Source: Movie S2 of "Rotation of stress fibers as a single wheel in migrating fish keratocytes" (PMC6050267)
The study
Keratocytes are wound-healing skin cells that crawl fast, with a frontal lamellipodium and a rear spindle-shaped cell body. Their stress fibers (thick actomyosin bundles) lie almost perpendicular to the migration direction. The authors use 3D live imaging and perturbations to ask what these fibers do during migration.

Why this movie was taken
It is a basic 3D recording of the actin cytoskeleton in a live migrating keratocyte cultured from a Central American cichlid scale; no drug or cutting is mentioned for this cell. Alexa phalloidin, which binds filamentous actin, was loaded by electroporation; greyscale brightness reports labelled F-actin. Each time point is a 3D reconstruction of confocal sections (about 40 slices, 0.5 µm apart, 56 ms per slice). Stacks were repeated every 10 s; playback is 150 times real time. Single panel; no clock or scale bar is visible in the two frames checked. The exact viewing angle and migration direction on screen are not stated.

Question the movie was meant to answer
How are the stress fibers arranged in three dimensions, and what, if anything, do they do while the cell migrates?

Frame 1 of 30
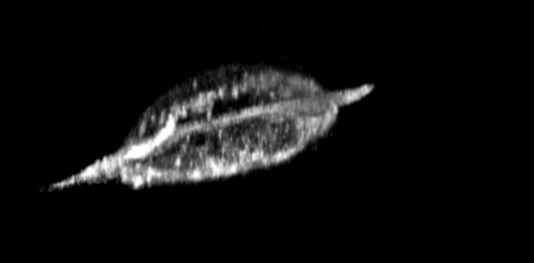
This keratocyte divides its crawling between two actin systems. In keratocytes generally, branched actin polymerises at the front of a thin lamellipodium and pushes the membrane outward, while adhesions grip the substrate and myosin II contracts actin bundles at the rear, helping to retract it and bring the cell body forward. The stress fibers span the body from side to side, almost perpendicular to travel, so simple shortening would pull the flanks inward rather than move the cell ahead. The movie therefore asks whether they stay fixed, slide, shorten or circulate around the body.

Here the cell already has a polarised, spindle-shaped body. Phalloidin-labelled F-actin forms a shell around a dim interior, probably where the nucleus and organelles exclude filaments. One long bundle runs between the two ends, and a shorter, thicker and brighter one curves up from one flank, with patchier actin above it; these are probably stress fibers lying at different heights or depths. The tapered extensions at both ends are probably lateral parts of the lamellipodium seen nearly edge-on, though the viewing angle is not given. The vertical streaking may be axial blur, so it cannot be read as filaments. One time point shows arrangement only; neither migration nor fiber movement can be judged yet.

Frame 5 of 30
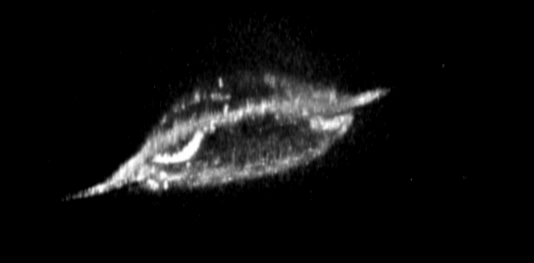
The keratocyte is carrying a stress fiber forward over the top of its body rather than keeping it fixed in place. Over about 40 s, the thick phalloidin-labelled bundle near one flank, which first lay against the long actin band, moves steadily inward and across it. It ends up on the band's other side, bowed and still about as long. The beaded actin that continued from its inner end starts beyond the band and ends merged with it. A short bundle brightens at the opposite flank, perhaps the far end of the same fiber.

The band itself moves the opposite way relative to the body, so the two structures cross. Sections through this same cell (the companion Movie S3) explain this: one fiber moves forward along the top while actin on the rear face climbs from about a fifth to a third of the body's height. The band therefore probably marks that climbing rear actin, where it joins the lateral extensions. Opposite motion on two faces fits circulation, and the little net shortening argues against simple contraction.

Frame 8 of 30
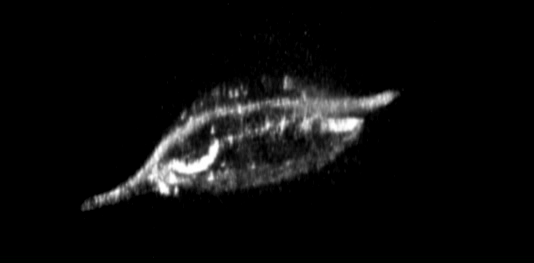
The keratocyte now reveals one stress fiber spanning most of the body, with its middle moving more than its ends. Over about 30 s, the beaded phalloidin-labelled strand that had merged with the long actin band peels steadily away. It forms a dotted line from the thick curved bundle to the brightening bundle at the opposite flank, strengthening the suggestion that the two bundles are parts of one fiber. Both keep roughly their length and move little beyond the body's own movement, while the middle sweeps forward. A fiber arched over the body and swinging about its long axis, like a jump rope, would move this way.

The band moves rearward relative to the body as the strand moves forward, so the gap opens from both sides. In the sections, the fiber begins down the front shoulder while the rear-face actin climbs to about half the body's height. Whole-cell tilting would not explain these changing positions in cross-section. The spots beyond the band draw closer to it; the sections show other fibers rising over the back and onto the top, so these spots probably belong to fibers on the same path.

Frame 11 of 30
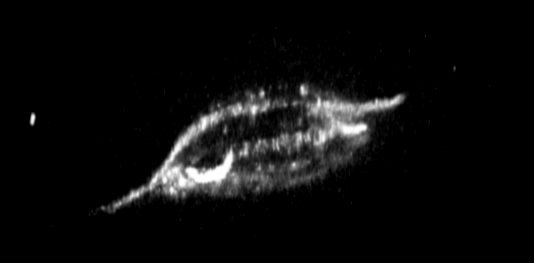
The keratocyte continues to sweep the middle of the stress fiber across its body. Over about 30 s the beaded F-actin strand moves steadily away from the long band, widening the gap by about 60%, and approaches the opposite body edge. Nearly all of this is now the strand's own movement, since the band's rearward shift almost stops. In the companion sections, faint substrate-level actin lies only ahead of the body on the side toward which the strand moves. That side is therefore the front, and the fiber is descending the front face.

The body outline hardly changes its width, which also weakens tilting of the whole cell. The thick end bundles shift mainly along with the cell, as expected if the fiber's ends lie near the axis of turning. Bright patches at the base of the body near the curved bundle shift rearward and merge with the root of that flank's extension. In the sections the ventral actin likewise lags behind the advancing body, as expected underneath a rolling one.

The spots beyond the band now reach it, strengthening the case for a series of fibers. The driving force is not visible here; other work attributes the turning to stress fiber contraction (PMC12582641).

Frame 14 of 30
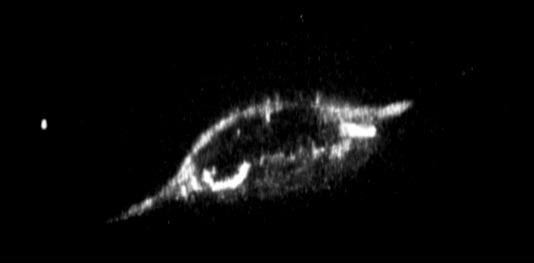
The keratocyte keeps turning the stress fiber around its body, and a second one seems to be following it. Relative to the long F-actin band, the middle strand moves about a third farther away over 30 s and nears the front edge of the body. The band now holds its place, and in the sections the rear-face actin has also nearly stopped climbing. The curved end bundle keeps its place in the cell but bends into a U as its inner tip lowers, as if the moving middle pulls it along. Spots that lay beyond the band have reached it, and one now pokes through to its inner side, which supports fibers following in series over the top.

The strand looks thin and dim in this frame, but it was bright 10 s earlier, so this is probably fluctuating detection rather than filament loss. An F-actin speck outside the cell shifts much as the cell does. It is not a safe fixed reference: the sections show the body advancing over ventral actin that lags behind it, so much of the cell's displacement is crawling. The speck may be debris travelling with the cell.

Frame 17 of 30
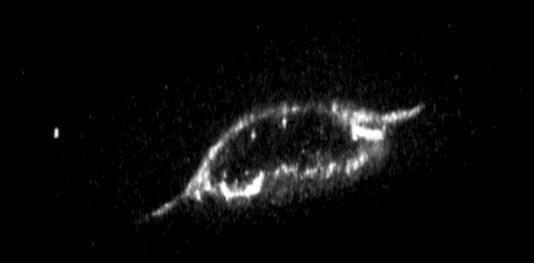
The keratocyte keeps carrying the leading stress fiber toward the front edge of its body, while more of a possible second fiber comes off the long F-actin band. Over 30 s the strand's gap from the band widens by roughly a fifth. Relative to the body, the strand advances about as far as in each of the previous two intervals, so its turning has not visibly slowed. Until about 10 s before this time point, the companion sections still show this fiber descending the front face, now below mid-height. Both bright end bundles mostly keep their places.

One trailing spot has separated from the band and almost draws level with another that holds its distance. They could be beads of one following fiber, but two spots cannot establish a continuous filament.

The strand is bright and beaded again. The lateral extension beyond the curved bundle shortens more than the body's movement explains, probably by retracting, though its faint tip could be fading from view.

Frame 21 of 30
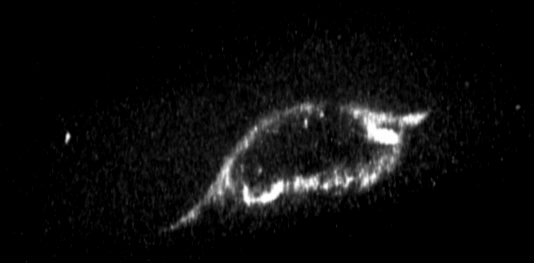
The keratocyte has brought the leading stress fiber almost to the front edge of its body. Over 40 s the beaded middle strand's gap from the long F-actin band widens by another fifth or so, while the hazy actin beyond it narrows until the strand nearly forms the body's border, joining the two bright end bundles. The strand's own advance slows to about half that of the previous interval, as expected for a fiber nearing the silhouette edge of a rounded body, although real slowing would look the same. The movie does not yet show it rounding the edge.

The case for a following fiber grows: a third spot emerges from the band beside the other two, and together they form an oblique row. The first spot then dims almost beyond detection, so continuity remains unproven. The band thins variably near the newest spot.

The end bundles also shift farther than the tip of the extension on the leading side of this shift, so that extension shortens. The opposite one roughly keeps its length.

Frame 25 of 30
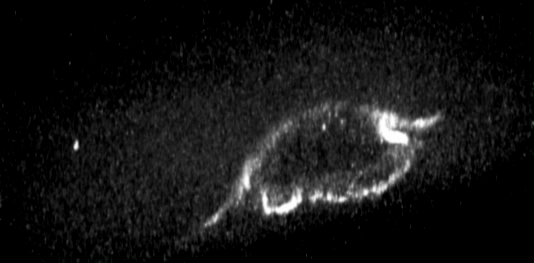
The keratocyte has now brought the leading stress fiber to the front border of its body. Over 40 s the haze beyond this beaded F-actin strand disappears, leaving the strand as a thin, sharp rim, with faint haze on its inner side. The fiber probably lies near the front base, where the front face turns under toward the substrate, as circulation predicts. No frame yet shows it returning along the underside, so it could also have stopped at the edge.

The possible following fiber makes little progress: its brighter spot holds its distance from the band and the other moves only slightly inward. With no third spot staying distinct, a continuous second fiber remains unproven.

The tip of the extension beyond the curved bundle moves about twice as far as the opposite tip, so the span between tips shortens by roughly 6%. The two end bundles keep their separation, so the body between them is not contracting measurably. Retraction of that extension explains the shortening, and a small turn of the cell may contribute, because the line joining the two tips and the line joining the end bundles both rotate in this view.

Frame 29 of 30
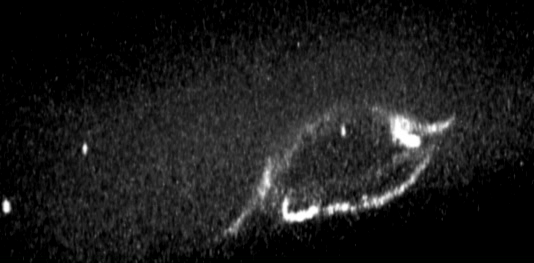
The keratocyte holds the leading stress fiber at the front border of its body and probably draws its parts into line there. Over 40 s the U-shaped bundle loses its raised inner arm: the tip lowers and extends until it meets the beaded F-actin strand. Together they form an almost continuous rim, strengthening the case that they are one fiber. Tension or further turning could open the bend.

Near the other end bundle, a faint actin strand stands apart on the inner side of the rim, and over this interval it moves gradually farther from it. It could be part of a fiber starting back along the underside, or ventral actin left behind as the body advances. The bright rim itself stays at the border, so a full circuit remains undemonstrated.

The possible following fiber still shows one steady spot and one that flickers, with little advance. The long band looks faint and broken midway, but the background haze is brightening too, so filament loss cannot be inferred. The tip beyond the U-shaped bundle again outpaces the other, shortening the span between tips, while the end bundles keep their separation.

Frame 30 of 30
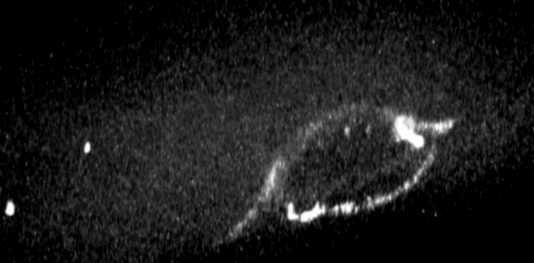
The keratocyte keeps the leading stress fiber at the front border of its body over these last 10 s, with little movement relative to the body. The beaded F-actin rim still runs between the two end bundles. A narrow gap appears in the curved bundle near its bend; a similar gap opened and closed within 10 s earlier, so uneven detection is likelier than a break.

The faint strand inside the rim is dimmer but still detectable near the opposite end bundle. It has not been followed from the rim back across the underside, so neither a returning fiber nor ventral actin left behind is excluded. The second trailing spot also reappears, level with the first; a continuous following fiber remains unproven at this stage.

Over nearly five minutes, then, the fiber's middle crossed the top and descended the front face while its ends largely kept their places. Together with the rear actin that climbed early on, this fits stress fibers turning with a forward-rolling cell body. The movie shows only one crossing, neither a full circuit nor the force driving it.

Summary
In keratocytes generally, actin polymerisation pushes the lamellipodium forward while myosin II contracts actin bundles in the body. In this cell, phalloidin-labelled F-actin forms a shell around a dim interior, a long band that probably marks actin on the rear face where it joins the lateral extensions, and thick bundles toward both ends of the spindle. From 0 to 40 s, a beaded strand moved forward across the band while the band shifted rearward relative to the body. By 70 s the strand lined up with both end bundles, probably as parts of one stress fiber. From 70 to 200 s, its middle swept toward the front edge while its ends largely kept their places. It formed the front border by 240 s and stayed there to 290 s. Spots followed over the top, probably from further fibers, but made little progress after about 200 s. From about 100 s the span between the cell's lateral tips also shortened, mainly at one end.

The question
The movie answers most of it when read with sections through the same cell (Movie S3). The fibers run along the spindle, between its two ends, with their middles arched over the body surface. They are not fixed. Over the first 150 s of the sections, one fiber moves forward along the top and descends the front face, turning through about 70° around the centre of the section, while rear-face actin climbs and other fibers come over the back. Timing and geometry match frames 1–16 here. Whole-cell tilting cannot produce these changes in cross-section, so the fibers circulate around the body's long axis, top moving forward, as in a forward roll. Over the same time the body advances by about three-quarters of its own width, with ventral actin lagging behind, so turning accompanies crawling. Frames 25–30 show the leading fiber staying at the front border, so neither a return along the underside nor a full circuit is shown. This movie does not identify the driving force; other work found that stress fibers turn faster than the nucleus or membrane, and that cells without stress fibers after low-dose blebbistatin do not turn (PMC12582641).

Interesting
First, the fiber travels less than perfect rolling requires. In the sections it moves along the surface only about 60% as far as the body advances. That agrees with other work in which turning predicted about half the measured migration speed (PMC12582641), so the body may be partly rolled and partly carried. Moderately sure, from one cell; compare turning and advance in many cells.

Second, the cell shortens lopsidedly. From frame 17 to 30, the tip beyond the U-shaped bundle moves nearly three times as far as the other tip, while the end bundles keep their separation. One extension may be losing adhesion and retracting, perhaps as the cell turns. Moderately sure; image adhesions and traction forces together with actin.

Third, one end bundle bends into a U by frame 14, then opens by frame 29 as it joins the strand. This could reflect changing tension, or a turning fiber seen in projection. Low confidence; trace its length in 3D, then cut the middle by laser and measure recoil. Brightness differences between the ends and the shell should not be interpreted, because the end bundles are saturated and the display brightens with time.

